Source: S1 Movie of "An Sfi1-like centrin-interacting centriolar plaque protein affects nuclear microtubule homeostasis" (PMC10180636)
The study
The authors examine PfSlp, a candidate partner of centrin, in the blood stages of the malaria parasite Plasmodium falciparum, which multiplies its nuclei inside a red blood cell before forming daughter cells. In their Slp line (3D7 background) the PfSlp gene carries a GFP tag and a glmS ribozyme, so that adding glucosamine (GlcN) lowers its mRNA. They film microtubules in living parasites with and without GlcN.

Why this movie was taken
It is the untreated (-GlcN) Slp control, a parasite entering the schizont stage inside a human red blood cell. Left panel: the live microtubule dye SPY555-Tubulin alone (magenta). Right panel: the same signal over the transmitted-light image (grey). PfSlp-GFP and DNA are not shown. Airyscan-processed confocal maximum projections of z-stacks about 6 µm deep; one stack every 10 min; printed clock from 0 to 840 min. The caption gives image dimensions as 10 x 10 µm, presumably per panel; no scale bar is visible.

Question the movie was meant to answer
How do the shape, number, position and brightness of the microtubule structures change over time in a parasite without GlcN?

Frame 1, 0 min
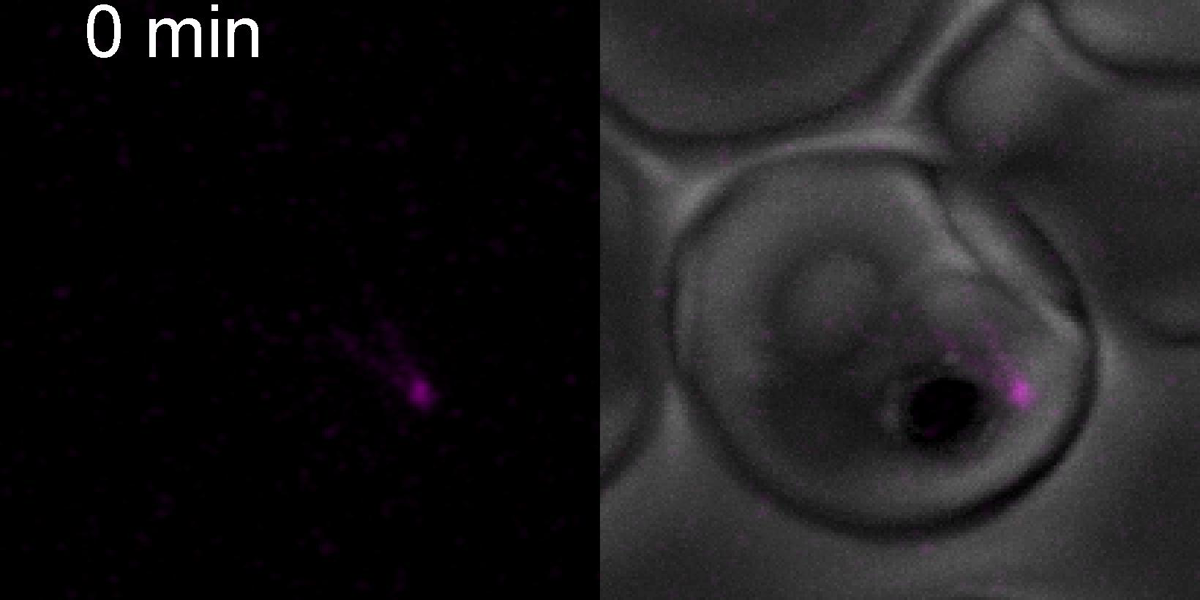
A human red blood cell houses a *Plasmodium falciparum* parasite with one visible microtubule array, probably a hemispindle inside its still-single nucleus. SPY555-Tubulin marks a bright focus from which faint fibres fan out for roughly 1.5–2 µm, as expected if microtubules radiate from one organizing centre into the nucleoplasm. The focus lies beside the dark hemozoin, the crystallized heme left from hemoglobin digestion in the food vacuole, so this parasite has already fed extensively.

From other work, that organizing centre is the centriolar plaque, which has no centrioles: centrin sits in its outer, cytoplasmic part, while microtubules nucleate from a region inside the nucleus. The nuclear envelope stays intact through mitosis. The hemispindle normally gives way to a compact spindle between duplicated plaques, which elongates to separate the chromosomes; nuclei then repeat this asynchronously in shared cytoplasm before daughter merozoites are cut out.

Slp may work with centrin at the plaque, so its loss could disturb how microtubules are organized there. This untreated parasite sets the reference for timing and architecture. Without DNA or Slp signal, the nuclear count and the plaque itself are inferred; the single array suggests that the first spindle has not yet formed.

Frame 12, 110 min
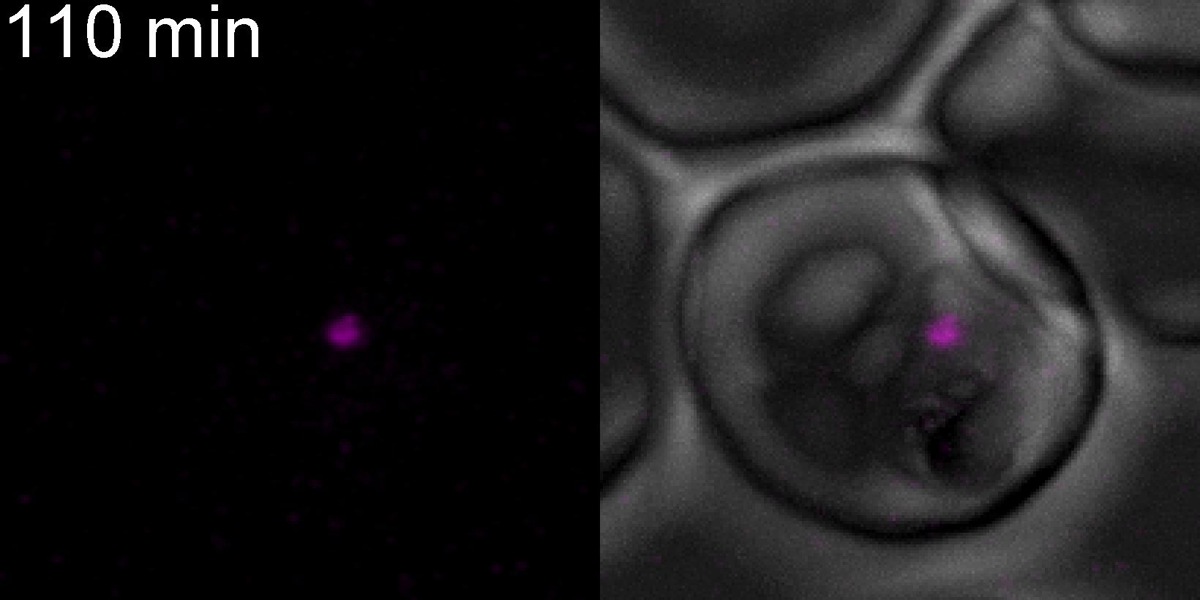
The parasite has remodelled its hemispindle into a compact structure that is probably the first mitotic spindle. Through 70 min and again at 90-100 min the microtubules radiated from one focus, but the array was restless. Between 30 and 40 min the focus moved about 1.3 µm to the opposite side of the fan, so the fibres now pointed back toward the host-cell edge; the nucleus probably turned, or the organizing centre slid along its envelope. SPY555-Tubulin was brightest at 70 and 90 min, when the fibres thickened into distinct branches, but it fell in the frames between and after, so this is fluctuation, perhaps in bundling or orientation, rather than steady growth.

By 110 min the long fibres are gone, leaving one bright body roughly 0.5 µm across. A branch still extends at 100 min, so the switch took at most 10 min, fast enough for long microtubules to depolymerize and short ones to assemble. The array also looked compact for a single frame at 80 min and then fanned out again, so one compact frame cannot yet prove a change of state. In other work, such compaction accompanies plaque duplication and the likely onset of DNA replication (PMC8473725, PMC9980825). Two poles are not resolved here, so bipolarity remains inferred.

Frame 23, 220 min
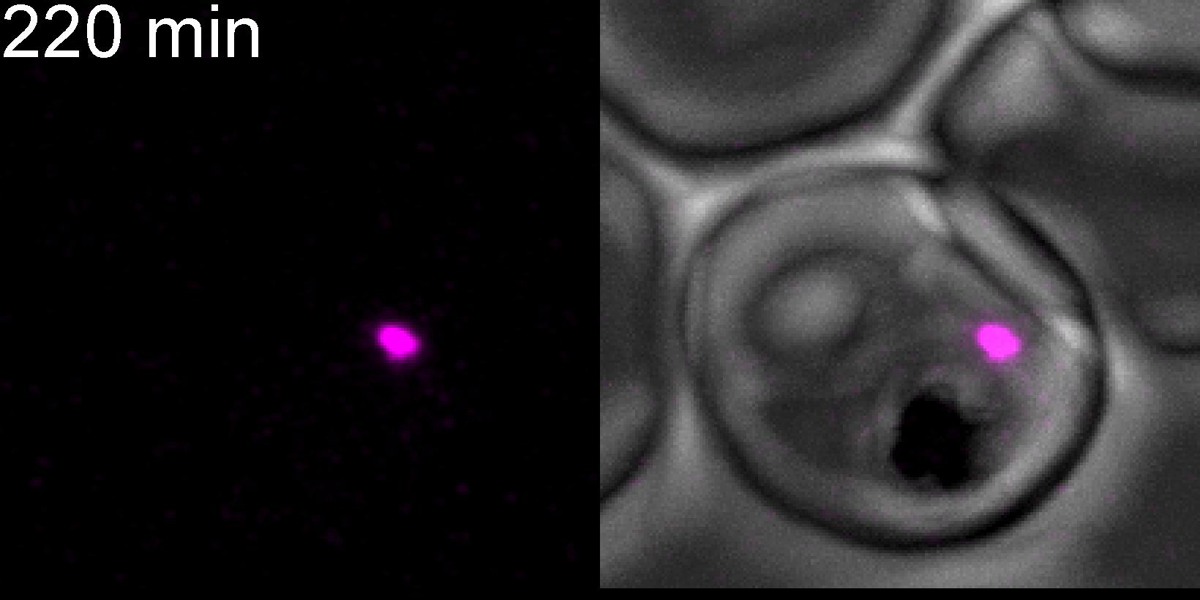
The parasite is building and holding one compact mitotic spindle, which has not yet elongated to separate the chromosomes. SPY555-Tubulin brightens strongly at 130-140 min, when the body is still nearly round, and by 180 min the body has become an oval about 0.7 by 0.5 µm that keeps its shape through 220 min. More short, densely packed microtubules would explain both changes, but the transmitted light also brightens between 110 and 140 min, so altered imaging may contribute to that jump; dye uptake may add to it, and saturation hides any late gain.

No long fan of fibres returns in nearly two hours, which supports a change of state rather than a brief collapse of the hemispindle. The oval's long axis probably runs between duplicated plaques, though no separate poles are resolved. In other work this compact stage overlaps DNA replication and kinetochore attachment, which could explain the wait.

The spindle also moves about 1.3 µm toward the nearby host-cell edge, reaching furthest around 200-210 min before shifting partly back, probably with its nucleus or along the envelope.

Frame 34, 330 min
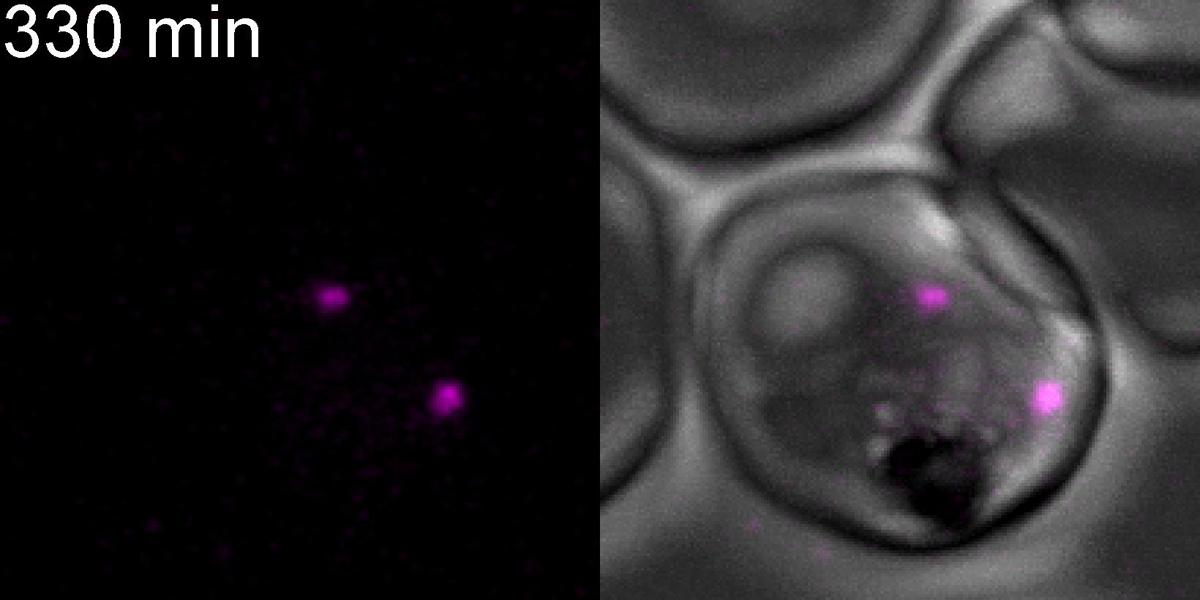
The parasite has completed what is probably its first spindle division, with two organizing centres now about 2.5 µm apart. After holding the compact spindle through 270 min, it stretches the spindle into a rod about 1 µm long by 280 min, supporting the earlier inference of bipolarity. At 290 min the dense array has opened into a bright focus with a dim, splayed array, and at 300 min one continuous bundle joins two bright poles about 3.6 µm apart: the fully extended spindle. In fixed P. falciparum, such interpolar microtubules average 2.9 µm and retract before the nucleus splits (PMC10727503). By 310 min the link is broken, the brighter pole still trailing fibres toward its fainter partner.

Spindle elongation therefore takes about 20 min after a wait of nearly three hours, as expected if anaphase starts abruptly once chromosomes are attached. Sliding and growth of interpolar microtubules probably push the poles apart. The total SPY555-Tubulin signal does not visibly fall until after 300 min, so the dense microtubules probably first spread into long fibres and disassemble afterwards, although saturation hides the starting amount.

By 330 min the long fibres have retracted into two compact, unequal foci, perhaps post-division hemispindles collapsing or new spindles starting. Without DNA or envelope labels, two separate nuclei remain an inference.

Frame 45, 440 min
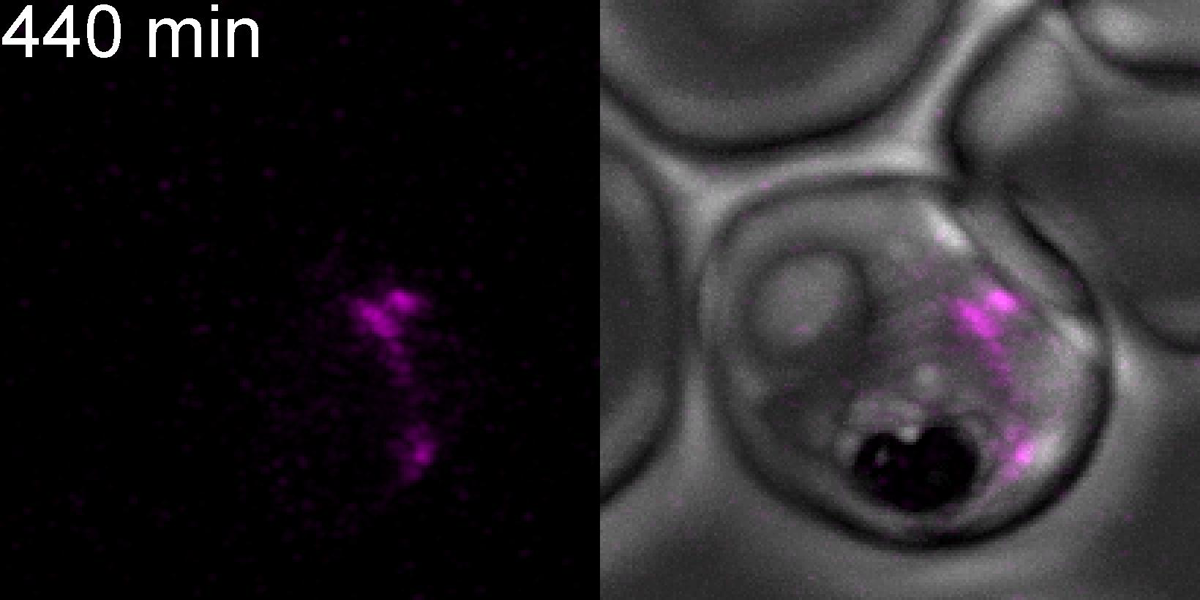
Both organizing centres have built a second-round spindle, and both spindles have now left the compact state one after the other. By 350 min the unequal foci are dense, bright bodies of similar intensity, which supports new spindles starting at 330 min. They stay compact, about 2 µm apart, through 410 min. The spindle nearer the hemozoin dims and becomes two-lobed by 420 min while its neighbour is unchanged, and at 430 min it has opened into foci about 1 µm apart; the neighbour has opened into dim clumps by 440 min. This offset of roughly 20 min fits nuclei with their own mitotic timing despite shared cytoplasm.

The compact phase lasts about 60-80 min, against at least 150 min in the first round, consistent with other work showing that each stage is slower in the first division (PMC8473725). As in the first anaphase, the dense bodies lose peak brightness while their signal spreads along fibres, so microtubules are probably redistributed as well as disassembled. A faint strand links the upper clumps to a focus beside the hemozoin; it could be one stretched spindle or two arrays overlapping in projection. Four separate poles, and thus four nuclei, are not yet established.

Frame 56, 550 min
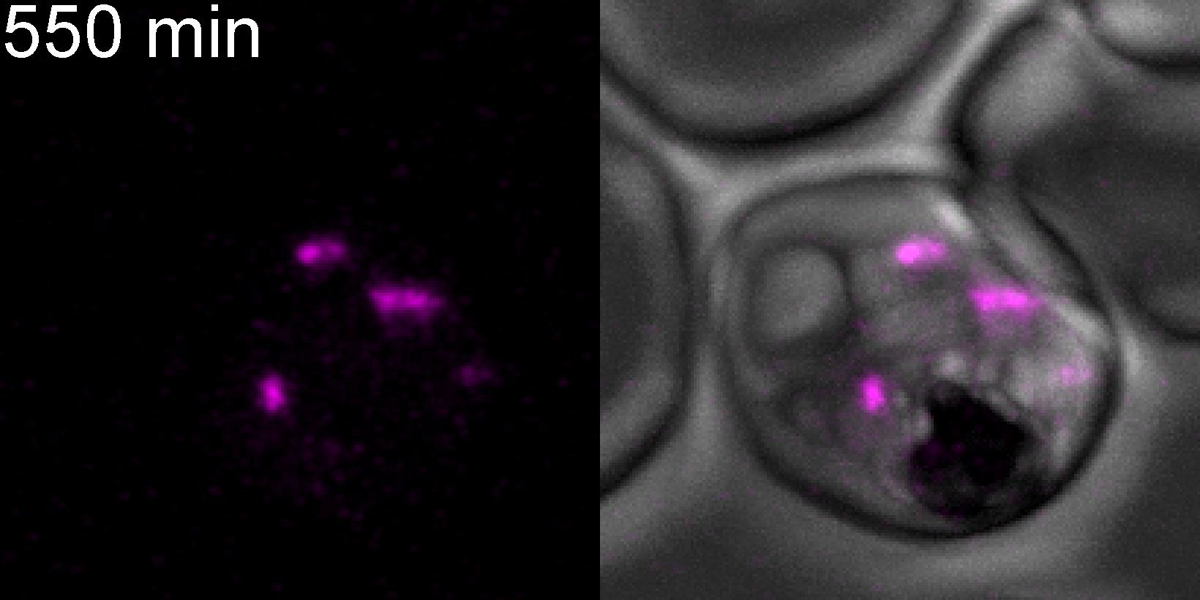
The parasite has finished its second round of division and is passing through a third, with nuclei now dividing in staggered pairs. At 450 min a fibre bundle about 1.8 µm long still joins two of four foci, a stretched spindle that supports the anaphase inferred at 440 min; by 460 min four microtubule structures are distinct, probably marking four nuclei. The two nearer the hemozoin compact first, while the other two are still dim or splayed; by 500 min all four are dense, bright spindles.

The earlier pair also leaves this state first: one is two-lobed by 510 min, and by 520 min both have given way to dim, scattered foci. The later pair stays bright through 540 min, then dims and stretches into rods about 0.9 and 1.2 µm long by 550 min, a lag of roughly 30 min. These pairs are probably not sisters: at 470 min the one long strand still visible runs from an early-compacting structure to a late one, although overlap in projection is possible. Asynchrony would then arise between sister nuclei, as other work finds for the interval from division to the next DNA replication (PMC9980825).

Compaction lasts roughly 30-50 min, shorter than in round two. One focus left of the hemozoin is already re-brightening, perhaps starting a fourth spindle. Eight poles are not resolved, and weak foci near hemozoin could be masked.

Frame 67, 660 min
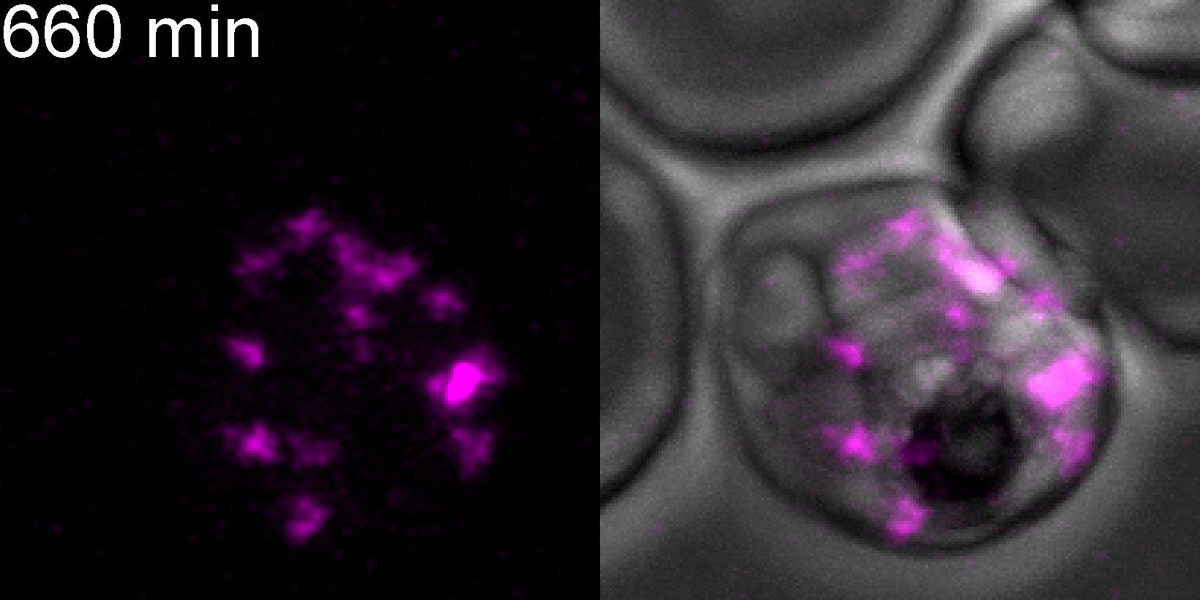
The parasite is carrying most of its nuclei through a fourth division, one after another rather than together. By 570 min about eight separate microtubule structures are visible, settling the earlier doubt about eight poles, and the focus left of the hemozoin has indeed become a spindle.

At 590 min four structures are dense spindles while the rest are dim. The left one then pulls into two foci about 1.4 µm apart, joined by a beaded strand, within 10 min, again a fast anaphase. The bottom spindle turns two-lobed at 620 min and opens by 640. The two farthest from the hemozoin compact only by 620 and disperse by 660. At least seven nuclei seem to take part; a faint central array never visibly compacts.

By 660 min one dense body remains, and most other microtubules form small branched arrays. These are probably post-division hemispindles; early subpellicular microtubules of forming merozoites are possible but unproven. Overlap prevents a reliable nuclear count.

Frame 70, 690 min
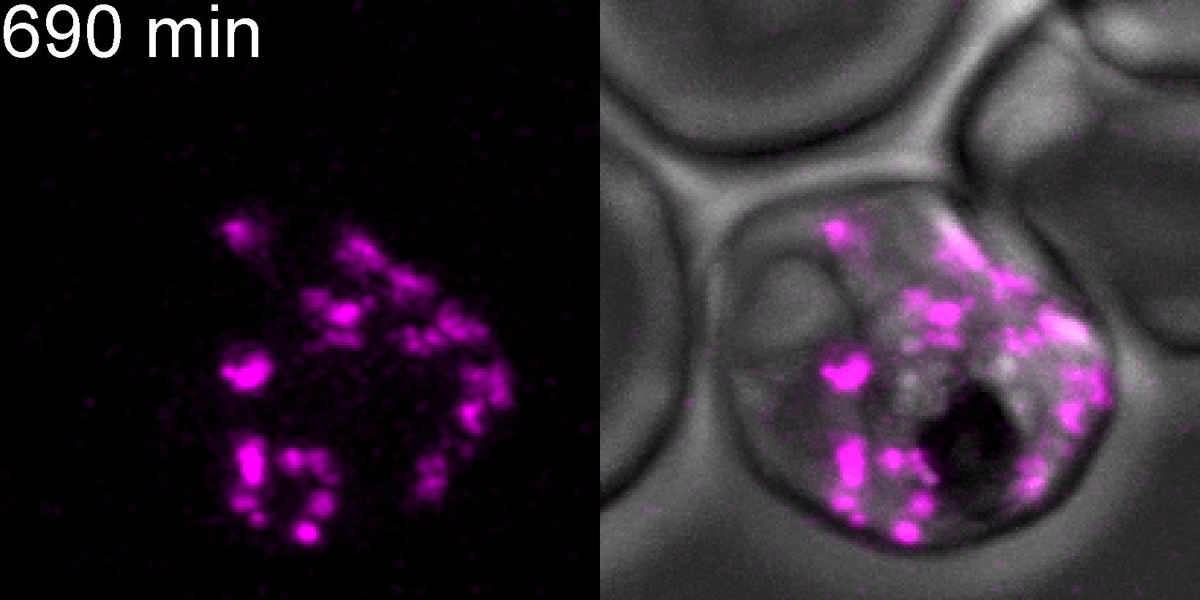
The parasite finishes its last obvious fourth-round spindle and sends some nuclei into what is probably a fifth, while its microtubules split into more and smaller units. The dense body at the right edge opens into separate clumps by 670 min, again a fast anaphase. The nucleus at the left then condenses its array into a dense, round spindle by 680 min, two-lobed and about 0.8 µm wide at 690. A neighbour below it forms a rod about 0.7 µm long, so division remains staggered.

Most other branched arrays have become compact foci, many paired, and roughly 22-24 can be distinguished around the periphery and hemozoin. Such pairs could be the poles of small spindles or sister hemispindles, so foci do not equal nuclei. In other work, the final mitosis overlaps with the start of daughter-cell assembly, so some may be early subpellicular microtubules. No merozoite outlines are visible yet, which leaves small mitotic arrays the safer reading.

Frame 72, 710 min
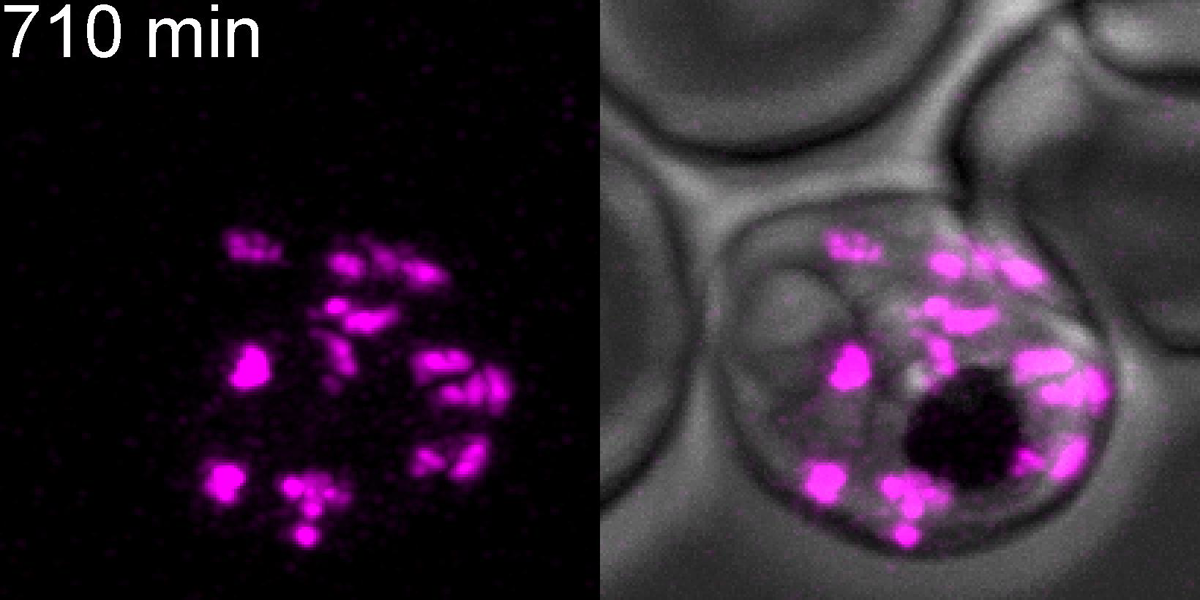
The parasite holds two nuclei in compact spindles while many of its other nuclei rebuild short, dense microtubule arrays. The left spindle, two-lobed at 690 min, stays bright and is a single body about 0.8 µm long at 710 min, so its lobes did not mark pole separation. The rod below it also fails to elongate: it shortens and rounds up by 710 min, apparently merging with a smaller neighbour or overlapping it in projection. Both are therefore probably still before anaphase.

Along the right edge and in the centre, weak clustered foci become brighter, smoother bars about 0.5-0.9 µm long, several lying side by side. Microtubules are probably growing and bundling there. The bars could be small final-round spindles, but their shape makes early subpellicular microtubules more plausible than at 690 min. With no merozoite outlines yet, both remain possible, and in other work late mitosis overlaps with daughter assembly.

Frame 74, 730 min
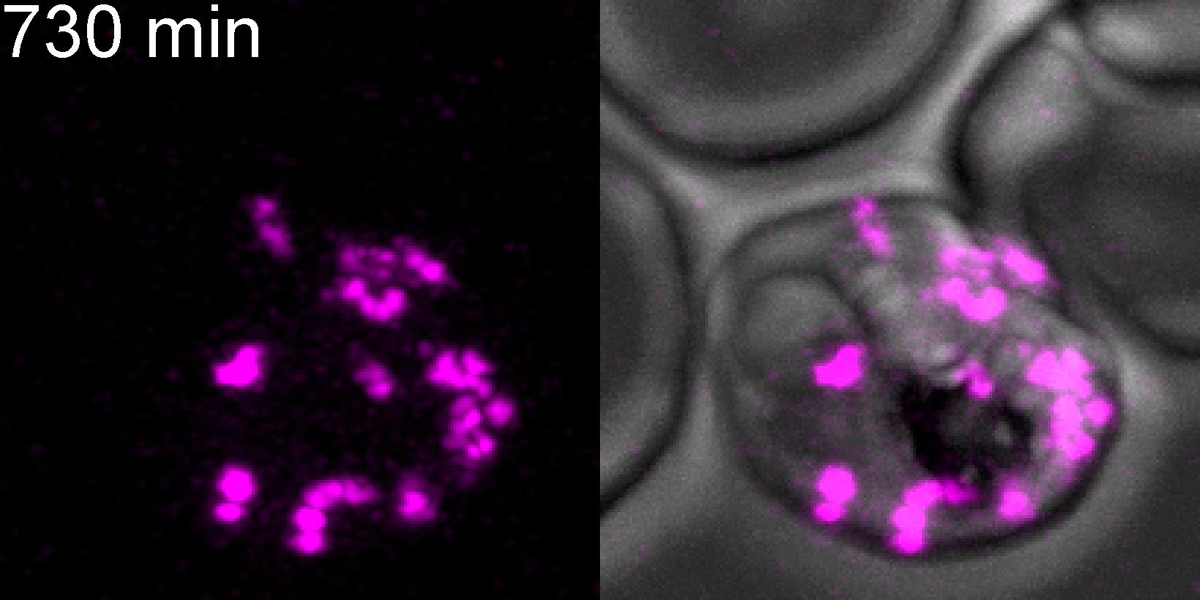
The parasite keeps reorganizing most of its small microtubule arrays while its two compact spindles stay dense. Along the right edge, the smooth bars break within 10 min into clusters of rounded foci that are still there at 730 min. Subpellicular microtubules are very stable in other work, so such fast turnover makes small mitotic arrays or hemispindles more likely and weakens my reading at 710 min, although tilting bars could also look rounder in projection. The left spindle lengthens slightly but stays in one piece. The lower one resolves into two touching, unequal bodies about 0.5 µm apart, which could be early pole separation or the smaller neighbour reappearing.

The hemozoin, compact at 710 min, loosens into an irregular mass with pale gaps, and the nearby cytoplasm turns granular. The food vacuole is probably changing shape or its crystals are shifting, though focus may contribute. No merozoite outlines are visible.

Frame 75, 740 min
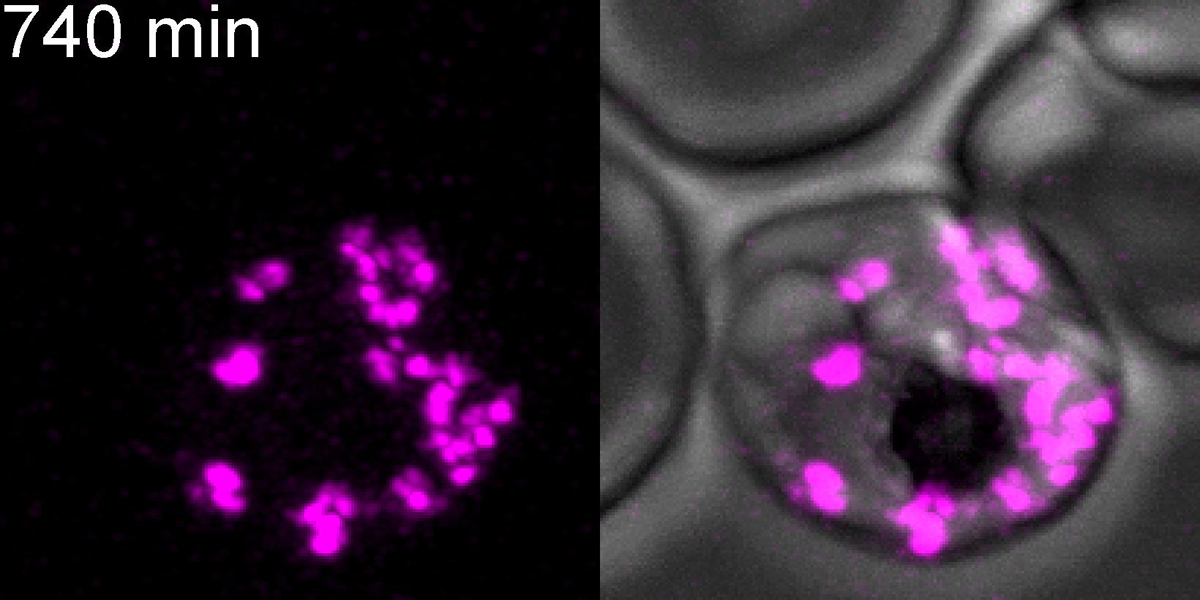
The parasite shifts its late microtubule arrays around without completing another clear division. The array at the upper left moves almost 1 µm inward and turns, now showing two lobes. At the bottom edge, the curved chain of foci gathers into a tight cluster. Whole nuclei probably move or rotate in the shared cytoplasm, although rotation of the entire parasite could contribute.

The left spindle stays dense and slightly rounder, so it has held its compact state for about 60 min with no sign of anaphase. The two lower bodies draw together into one two-lobed structure about 0.9 µm long, so their separation at 730 min was not lasting pole separation. Along the right edge, SPY555-Tubulin still marks many separate foci plus one short bar, which leaves small mitotic arrays the safer reading.

The hemozoin is compact and round again, so its loosening at 730 min was transient or a focus effect, not a lasting change in the food vacuole. No merozoite outlines are visible.

